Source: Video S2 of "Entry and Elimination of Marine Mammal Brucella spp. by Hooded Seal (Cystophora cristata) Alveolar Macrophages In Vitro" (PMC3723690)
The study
The authors collect cells from the lungs of euthanised hooded seals (Cystophora cristata) by bronchoalveolar lavage (BAL), culture the adherent cells, test whether they have the features of alveolar macrophages, and then challenge them with Brucella strains to follow the bacteria inside them.

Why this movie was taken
It is part of the basic description of the cultured cells, before any infection; no bacteria are present. BAL cells were grown for 7 days in a dish, then given medium with 2 µm green fluorescent carboxylated latex beads (0.05% v/v). One panel: phase contrast (grey) overlaid with green fluorescence (beads); the cells carry no label. Nikon BioStation, 40x; the field is a subset of the 20x area in Video S1, with 7 of the same cells. 85 frames over 6 h, unevenly spaced: every 3 min for 3 h, every 5 min for 1 h, then every 10 min for 2 h. Clock printed at lower left; scale bar 10 µm.

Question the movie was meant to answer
What do the shape and position of these adherent cells do over 6 h in culture with beads?

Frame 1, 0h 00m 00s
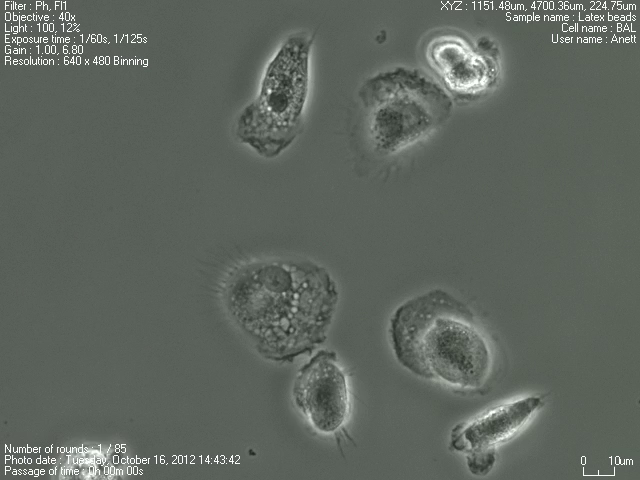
These are hooded seal lung cells that stuck to the dish and survived a week in culture, which is what alveolar macrophages do. In the lung, such macrophages patrol the airspace surface. Actin polymerisation pushes out thin lamellae and ruffles, adhesions grip the substrate, myosin pulls the rear forward, and the same actin machinery wraps and engulfs particles. The experiment offers 2 µm beads as inert prey and asks how shape and position change over 6 h.

At the start the population is already varied and looks polarised. Two cells surround a thick, granular body with a broad thin lamella, one of them ruffled along its edge. Two others are elongated with a tapering end, probably the trailing tail. The largest, about 35 µm across, is flattened enough to show its round nucleus and many vesicles, probably endosomes and lysosomes. Fine fibres fringe this cell and the small oval cell below it; they could be retraction fibres left by a withdrawing edge or exploratory filopodia, and only movement will tell. A phase-bright, rounded body touching the upper ruffled cell is thick and poorly spread: weakly attached, dividing or dying. No bead is in view, on the cells or around them, so this frame shows the cells' state without prey. None of them fluoresces detectably either.

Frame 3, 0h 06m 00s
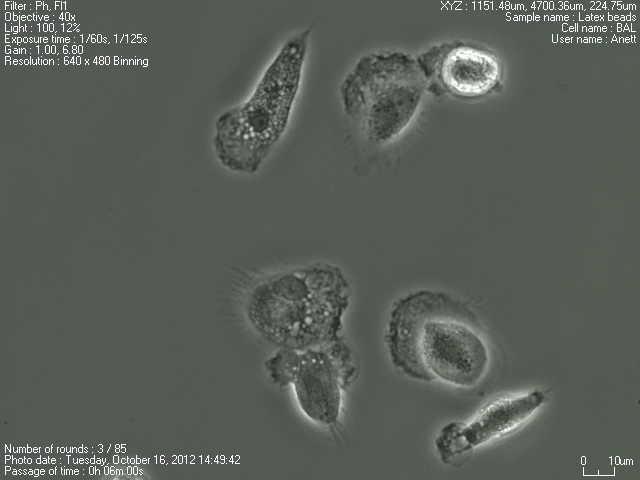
The macrophages are crawling, and protrusion at the front is only loosely coupled to release at the rear. The elongated upper cell pushes its broad lamella forward about 7 µm while its tail tip stays almost fixed, so the body is stretched. The large vesicle-rich cell pulls its fibre-fringed edge in by a similar distance and carries its nucleus along. The fibres stay behind and lengthen, which marks them as retraction fibres held by old adhesions. The ruffled upper cell also leaves strands and faint remnants at its rear.

The small oval cell first meets the large one through a narrow front, then spreads a ruffled lamella to both sides along the contact, perhaps because its neighbour blocks straight advance. The phase-bright cell is evidently alive, since its lamellae withdraw and re-form in new directions within 3 min; death now looks unlikely, and there is no sign of division. Such rapid switching suggests a polarity axis that is not yet stable. No bead is in view yet, so all this movement happens without prey.

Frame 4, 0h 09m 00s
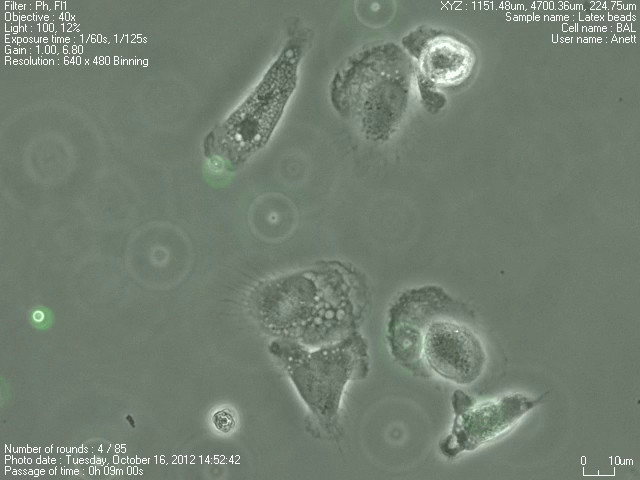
The macrophages meet their prey only now. Beads first appear in this interval, most as defocused rings still suspended above the cells, so the first 6 min serve as a bead-free baseline. One bead touches the leading lamella of the elongated upper cell, and another overlies the lamella of the lower right broad cell. Neither is clearly engulfed. The diffuse, granular fluorescence over the lowest elongated cell shows no discrete bead; it could be autofluorescence or out-of-focus light.

Spreading and shape change are brisk. The small oval cell flattens into a triangle along its contact, and the vesicle-rich cell extends a thin lamella about 7 µm away from its retraction fibres. The phase-bright cell's body shifts about 8 µm toward its ruffled neighbour with two separate lobes out, and the lowest cell's front splits in two, consistent with competing actin-driven fronts. Medium addition may contribute, but such remodelling preceded the beads.

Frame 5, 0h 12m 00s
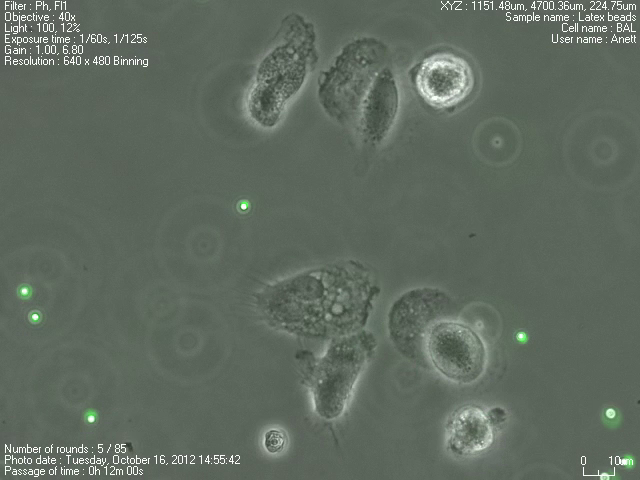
Several macrophages switch from spreading to contracting, and the elongated upper cell reverses polarity. Its bead-touched front withdraws almost 20 µm, the body and nucleus follow, and the former tail broadens into a ruffled lamella. Release of front adhesions plus actomyosin contraction, with actin assembly moving to the opposite end, would explain this.

The phase-bright cell pulls in both lobes and rounds up, detached from its ruffled neighbour, whose body narrows to a spindle beside a persisting lamella. Contact repulsion is possible, but the lowest cell also rounds up, leaving one small lobe, without visible contact. A shared disturbance from adding the beads could contribute; division is not shown. The vesicle-rich cell still advances away from its retraction fibres.

About a dozen beads have now sunk to near the level of the dish between cells, though one frame cannot show whether they are attached; none is visibly internalised. The beads over two lamellae are gone from those sites, so those encounters did not lead to visible capture. The lowest cell's diffuse fluorescence has vanished too, favouring out-of-focus bead light over autofluorescence.

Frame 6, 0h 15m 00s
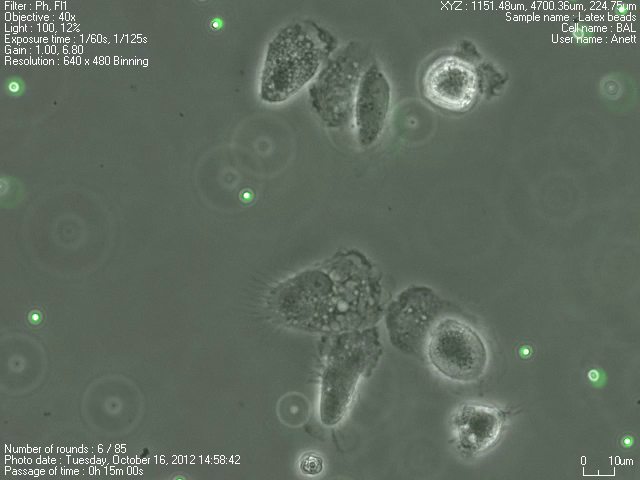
The contraction proves brief, and the macrophages resume protrusion within 3 min. The phase-bright cell pushes ruffled lobes from the side facing away from its ruffled neighbour; renewed actin assembly there fits contact repulsion but does not prove it. The lowest cell spreads into an angular shape, leaving fine processes where its lobe was, probably retraction fibres.

The elongated upper cell confirms its reversal: its former front withdraws another 8 µm or so, the body shortens into an oval, and the new ruffled front reaches the neighbour's lamella. The vesicle-rich cell ruffles strongly and closes the gap to the lower right broad cell, while its retraction fibres persist. The triangular cell withdraws its left lobe but keeps its broad lamella along the contact, so touching neighbours does not always trigger retreat.

No bead is visibly internalised. Most beads near the dish at 12 min have shifted or gone, so few are attached yet and the cells are meeting loose particles; the haze beside the spindle-shaped body is probably a defocused bead.

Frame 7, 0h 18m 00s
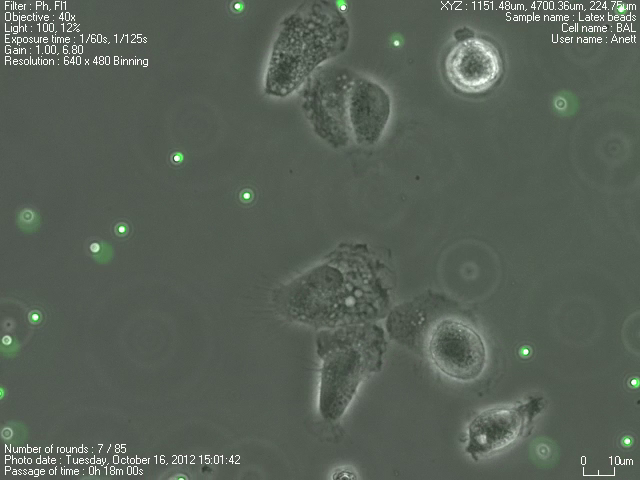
The macrophages' motility splits into two modes: flattened cells spread while holding their ground, and thick cells shift quickly. The phase-bright cell's body moves about 9 µm toward the side where its lobes were, then rounds up, keeping only one small lobe. Its protrusions therefore do steer it, but probably grip too weakly to keep it spread.

The lowest cell stretches into a two-ended shape, with a ruffled lobe growing where its fine processes lay. That weakens my retraction-fibre reading there; they may have been exploratory filopodia, or old fibres reused as tracks. The vesicle-rich cell flattens its ruffled front as its nucleus follows about 3 µm, and the spindle-shaped body shortens and widens again.

Four beads have not moved since 15 min, so stable settling has begun. One bead now lies at the reversed cell's expanding front, a possible contact, but none is visibly internalised.

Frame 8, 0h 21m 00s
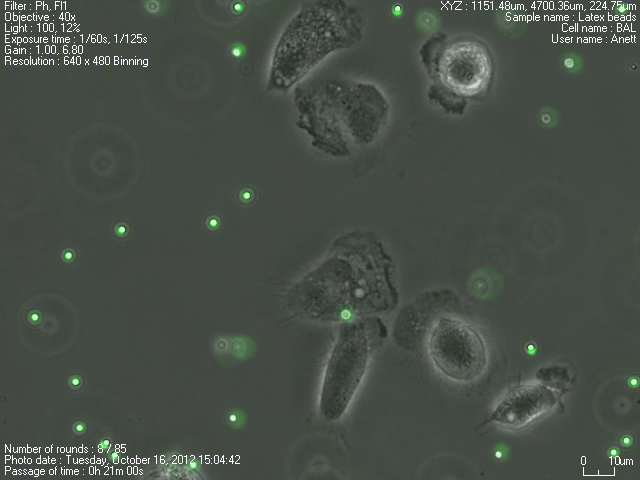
The macrophages' competing fronts resolve differently in thick and flattened cells. The lowest cell favours one axis for the moment: its rear lobe collapses into a tapering tail with fine strands, and its body moves about 12 µm toward the ruffled lobe, consistent with front adhesion and rear myosin contraction working together. The phase-bright cell instead puts two dark ruffled lobes out toward its neighbours, its body following about 3 µm. This weakens contact repulsion as a lasting cue and fits unstable polarity better.

The triangular cell withdraws most of its contact lamella and narrows to a spindle, so its spread along the neighbour was transient. The vesicle-rich cell keeps advancing from its fibres, and the spindle-shaped neighbour above flattens again behind a ruffled edge.

The bead at the reversed cell's front is gone, another uncaptured encounter. A slightly defocused bead now overlies the junction between the vesicle-rich and triangular cells, probably on their surface; uptake is not shown. More beads have settled between cells.

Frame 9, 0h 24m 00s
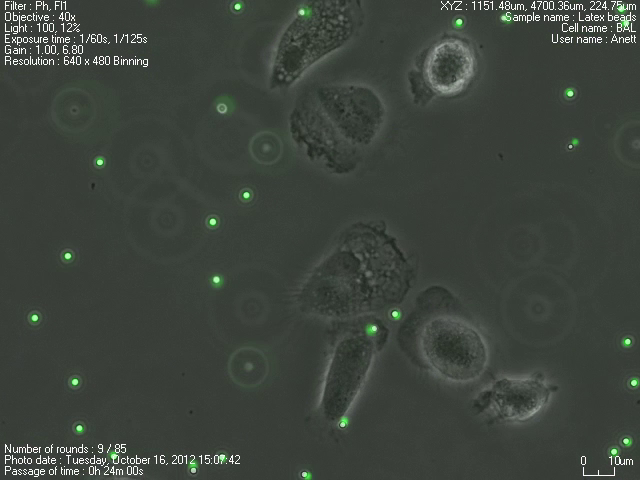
The macrophages keep re-choosing their fronts, and the lowest cell shows how briefly a choice can last: its leading lobe collapses to short projections within 3 min while a new ruffled lobe opens at the former tail. Actin assembly probably shifted to the opposite end, as in the elongated upper cell earlier.

The phase-bright cell drops one lobe, keeps the other, and its body moves about 5 µm toward its neighbours, further weakening lasting contact repulsion. The vesicle-rich cell remains the steadiest migrant, pushing its front out about 5 µm while the fibre-fringed edge follows. The ruffled upper cell also extends its lamella.

Encounters become more frequent as beads settle: beads now lie at both ends of the narrowed triangular cell, beside the vesicle-rich cell, and over the elongated upper cell. Offsets between some beads' phase and fluorescence images suggest motion between exposures, so those are probably loosely held at most; uptake is not shown.

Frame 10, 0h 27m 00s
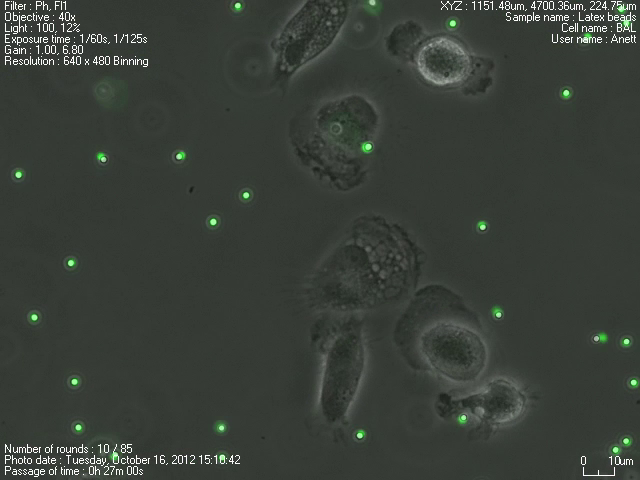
The lowest macrophage now turns its choice of front into movement. Its ruffled lobe facing the triangular cell reaches about 12 µm further on a narrow neck, and the body follows roughly 5 µm, leaving fine rear strands that are probably retraction fibres. The phase-bright cell instead replaces its single lobe with two on opposite sides and shifts only about 3 µm, as expected if opposing fronts compete.

The vesicle-rich cell shows larger, more distinct vacuoles behind its ruffled front. They are probably macropinosomes, fluid trapped by closing ruffles, though fusing endosomes or slightly different focus could contribute; they contain no bead signal. Its lower right neighbour broadens its lamella into a near-continuous fan while its body stays put.

The beads at the triangular and vesicle-rich cells have left their contact sites, so those encounters also failed. New beads lie against the lowest cell's neck and over the ruffled upper cell, where a second is still suspended; engulfment is not shown.

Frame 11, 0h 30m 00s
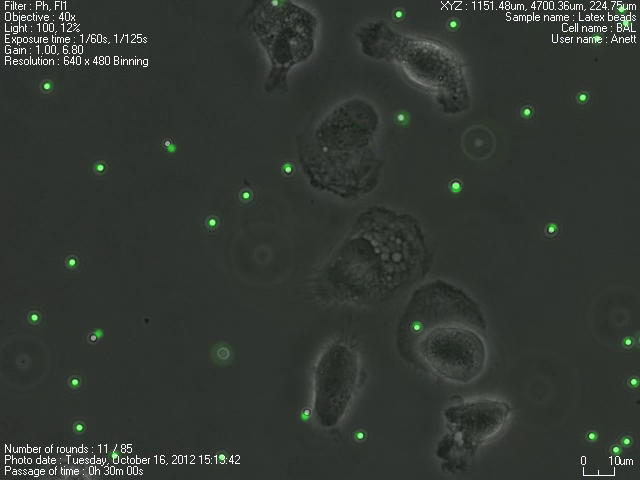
The thick macrophages can spread as well as shuffle: the phase-bright cell stretches between its two opposing lobes, its left one reaching about 9 µm further, and loses most of its bright halo as the body flattens. Both ends must now grip well enough to put the body under tension, so my suggestion that its lobes hold too weakly to keep it spread no longer fits.

The triangular cell pulls its remaining lamella off the vesicle-rich cell and contracts to an oval. Fine strands span the gap, probably retraction fibres still anchored at old adhesions. The lowest cell's body advances about 7 µm, but its main ruffled lobe now points away from the triangular cell, so its front has turned again.

The beads on the lowest cell's neck and over the ruffled upper cell are gone from those sites, with no fluorescence left inside either cell. A sharp bead now overlies the fan-shaped lamella of the lower right broad cell; whether it is bound is unclear.

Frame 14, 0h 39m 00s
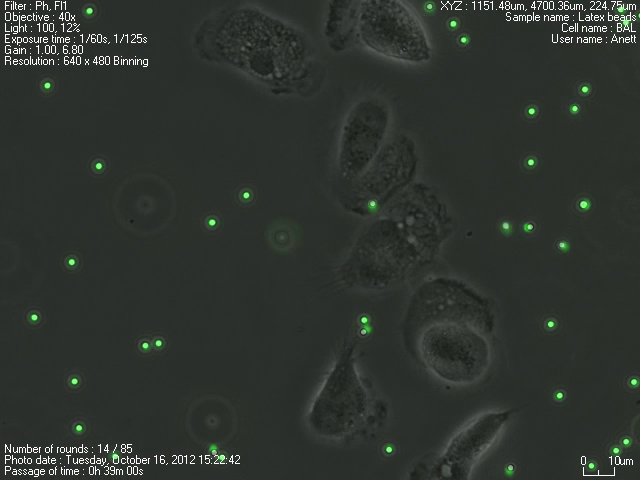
The macrophages now hold their chosen fronts longer, and several turn protrusion into net movement. The lowest cell extends its leading end away from the group for 9 min while its tail tip stays nearly fixed, so front traction is stretching the body against lasting rear adhesion. The phase-bright cell first pulls in its right lobe, then moves roughly 15 µm toward the other, as expected once one of two competing fronts lets go.

The elongated upper cell withdraws its narrow lobe and flattens until its nucleus shows. The triangular cell becomes a teardrop with a strand-bearing tail and a small ruffled lamella at the opposite end. The vesicle-rich cell advances about 9 µm and meets the ruffled upper cell's growing lamella. Fewer large vacuoles remain, consistent with macropinosomes shrinking or fusing, though focus could contribute.

The bead on the lower right cell's lamella was not retained. Another now overlies the new contact; internalisation is not shown.

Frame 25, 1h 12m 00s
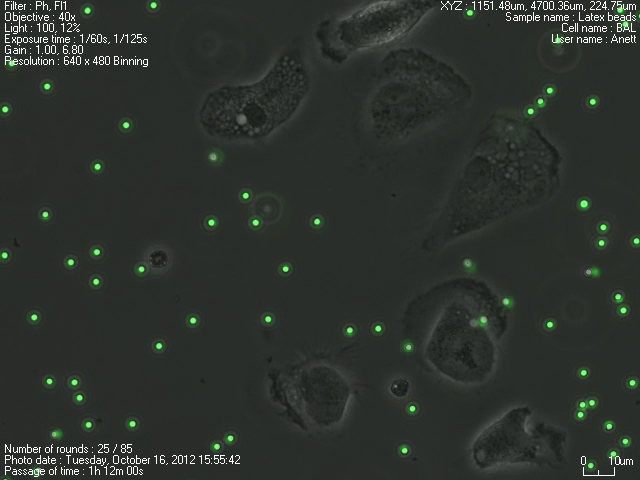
The macrophages now separate into travellers and residents. The vesicle-rich cell breaks from its neighbours and carries its nucleus about 35 µm, roughly 1 µm/min, while its once fibre-fringed edge narrows into a tail; sustained front assembly with rear contraction fits. The ruffled upper cell flattens into a fan and moves away as well. The lowest and teardrop-shaped cells both turn former tails into ruffled fronts by about 51 min, so even fronts held for several minutes are provisional. The phase-bright cell keeps switching lobes along the field's upper edge, touching the elongated upper cell at 45–48 min and the ruffled upper cell by 1h09.

The lower right cell stays put, but vacuoles in its lamella enlarge, apparently merge, then shrink, supporting macropinocytosis with later fusion. The elongated upper cell turns kidney-shaped and foamy; its bright vacuole beside the nucleus lacks bead fluorescence.

One bead now overlies the lower right cell and another its edge, while the vesicle-rich cell's front reaches a long-settled bead. Contact is likely; internalisation is not shown. Drifting granular bodies, probably cell fragments, suggest fluid movement that could also carry off loose beads.

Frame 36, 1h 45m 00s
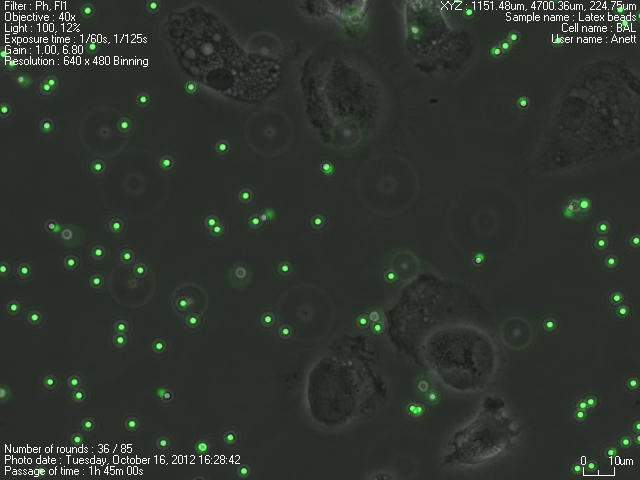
The macrophages may now be holding their first prey: bead fluorescence appears by 1h15 at the lower edge of the phase-bright cell, which sits beside the kidney-shaped cell and above the ruffled upper cell, and stays with it to 1h45, unlike every earlier encounter. That suggests binding by surface receptors, but the signal is out of focus and engulfment is not shown. Another cell entering beside it carries a bead too.

The vesicle-rich cell keeps migrating at about 1 µm/min. It sweeps across long-settled beads that then disappear without lasting fluorescence in the cell, so contact alone still does not ensure capture. Two beads over the resident lower right cell's lamella were also transient.

That resident's body barely moves while its lamella swings to the opposite flank. Its left neighbour, the former teardrop, likewise moves its ruffled front around the body from left, through the top, to the right. Actin assembly can therefore migrate along the edge as well as jump between poles. The kidney-shaped cell elongates and its vacuoles enlarge without bead signal, consistent with fluid uptake or endosome fusion.

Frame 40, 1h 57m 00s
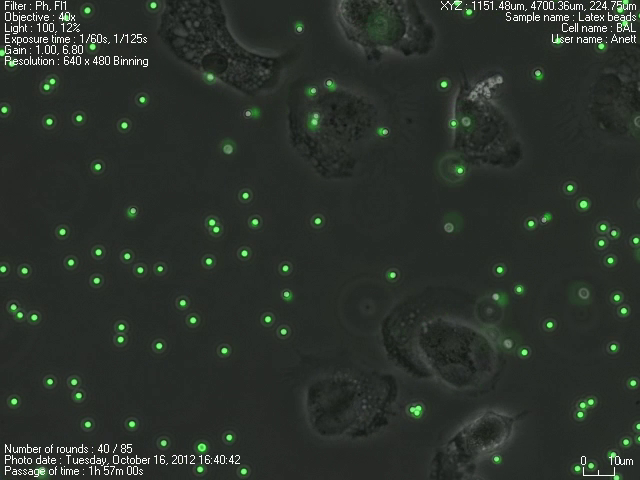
The macrophages now provide better evidence of bead capture, and the strongest candidates are moving cells. The cell that entered beside the phase-bright one crawls about 30 µm into the field in 12 min, faster than the vesicle-rich cell, which reaches the field's edge at its usual pace. A bead over the entering cell's body travels with it in every frame, about 33 µm in all from 1h45, so it is probably bound on top or held within the thick body rather than drifting past. A refractile, bead-free cluster also trails from its rear, perhaps blebs or a cell fragment.

The phase-bright cell keeps its fluorescence as it moves into view, now a haze over the body. That favours carried, out-of-focus beads, but engulfment is still not resolved.

Elsewhere contact remains fleeting: three beads over the central cell, the former ruffled upper cell, at 1h54 have shifted or gone 3 min later, and the resident lower right cell keeps none. The lowest cell collapses its upper lobe and extends a lamella the opposite way, another polarity reversal.

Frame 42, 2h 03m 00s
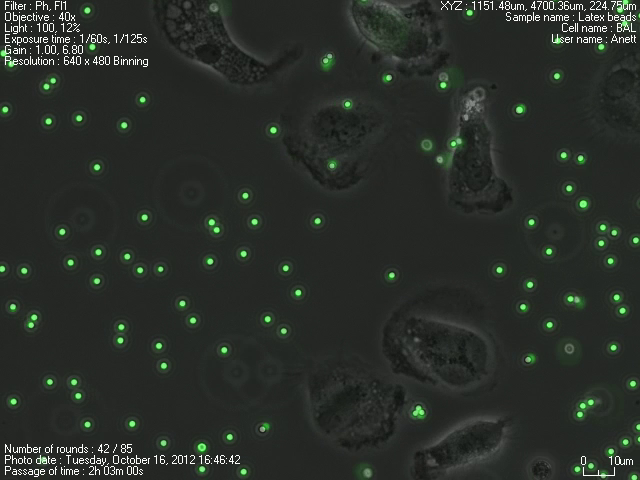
The fastest macrophage moves by first testing two fronts, then keeping one. By 2h00 it has pushed lamellae in two directions. Three minutes later one is withdrawn, and the body stretches behind the other, its nucleus advancing about 14 µm in 6 min. The refractile cluster follows more slowly at the narrowed rear, so it is still attached, perhaps as blebs on a tail under myosin tension.

The bead it carried is probably one of a small group now at its left flank; these move with the cell but slip backward relative to the nucleus, as surface-bound particles would if cortical actin flowed to the rear. Another, strongly defocused bead over the opposite side at 2h00 is gone by 2h03 and probably never attached. Uptake is not shown. The phase-bright cell keeps its diffuse fluorescence as it extends a ruffled lamella, as expected if it still carries beads.

The lower left macrophage, the former teardrop, flattens and spreads, the lowest cell elongates along its reversed axis, and the kidney-shaped cell draws out a tapering end. Beads at the central cell keep changing, consistent with weak contacts.

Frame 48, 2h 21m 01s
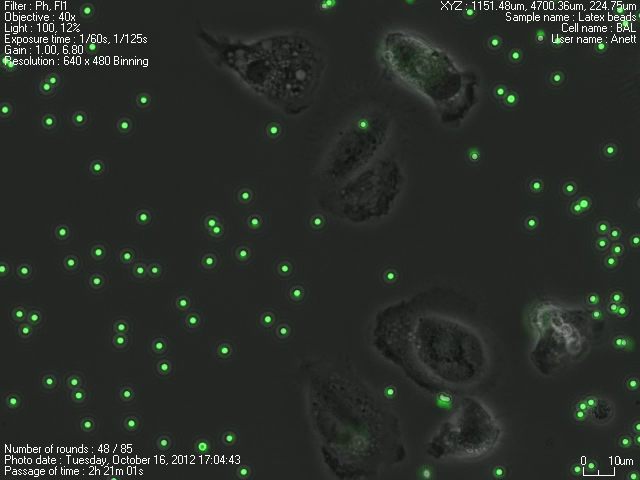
The fastest macrophage shows why crawling comes in jerks: its rear stays anchored until adhesions fail. It reopens two fronts at 2h06, withdraws one, and stretches against a tail drawn into a thin tether. By 2h12 the rear has sprung forward about 25 µm while the front gains much less, under 10 µm, consistent with actomyosin recoil. The rounded cell then crawls on with its refractile cluster. Beads at its flank jump forward about 18 µm with the recoil, and their fluorescence still marks its rear at 2h21, so they are probably bound to the cell rather than to the dish.

The central cell gives the clearest retention: one sharp bead follows its edge about 8 µm over 18 min. Engulfment remains unshown in both.

The phase-bright cell at upper right now glows across its cytoplasm but not over its nucleus. It showed no such signal before it picked up beads, and its neighbours show none now, so defocused light from beads on or in it is likelier than lysosomal autofluorescence. The kidney-shaped cell broadens its formerly tapering end into a front and leaves a tail opposite. The lowest cell shortens and meets the resident, with beads caught between them.

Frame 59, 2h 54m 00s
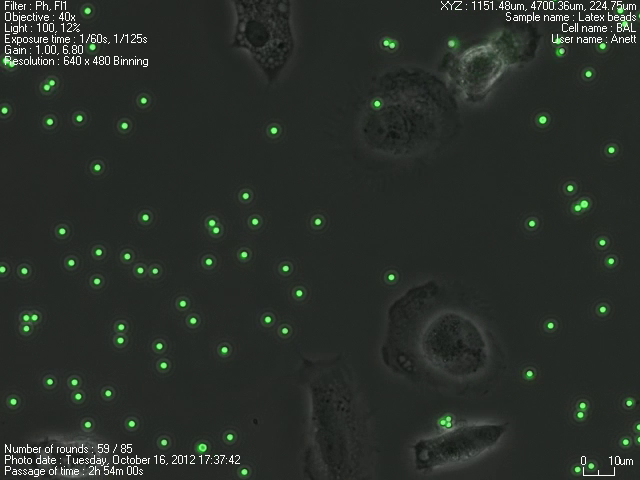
The macrophages keep cycling between gripping and letting go, while the central cell gives the best evidence yet of a lasting bead hold. That cell merges its two-part outline into a broad, flat disc, and the disc spreads and crawls about 23 µm to meet its upper right neighbour, its granular body following about 13 µm. Its lamella swings from the lower side around to the upper right, but the bead stays at the margin of the granular body, moving about 8 µm. The bead is therefore held by the cell body and not by whichever edge is leading. Binding on top, beneath or inside would all fit.

The upper right cell rounds up brightly by 2h33–2h42, then re-spreads as one cell, so no division is shown. Its fluorescence persists and discrete bead spots appear at its edges, so it keeps its beads through rounding.

The fastest cell leaves by 2h36, and several settled beads along its path go missing: swept off or carried away, their fate unseen. The kidney-shaped cell reverses, tapering where it had been broad. The resident's body rounds up in place. Beads between it and the lowest cell shift back and forth as a cluster while free beads stay still, suggesting these cells move them.

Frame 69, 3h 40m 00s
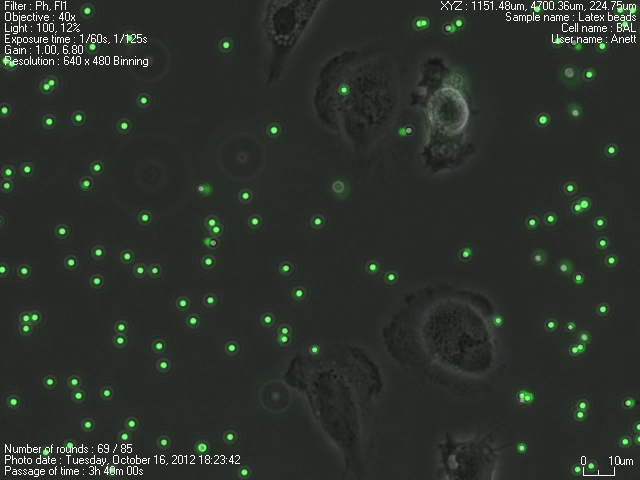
The upper right macrophage now gives clearer evidence that it carries beads. As it crawls about 17 µm into the open, defocused bead rings with fluorescent haze stay with its thick upper body from 3h05 to 3h40 while its fronts change. At 3h15 two separate rings lie at opposite flanks, so it holds more than one bead, above the focal plane. The beads could be bound on top or internalised.

Its shape cycles from broad lamella to spindle to a rounded body between two opposing lobes, again suggesting competing actin fronts. The central cell moves away, its sharp bead travelling about 11 µm with it. That bead sits at the cell's edge at 3h15, then the lamella extends past it, which fits durable binding but does not prove engulfment.

The lower left cell settles into a fan-shaped front and narrow tail. The resident spreads in place; its haze at 3h25 is transient. The lowest cell alternates between spindle and spiky compact forms, and the bead cluster beside it is gone, so that hold was weak.

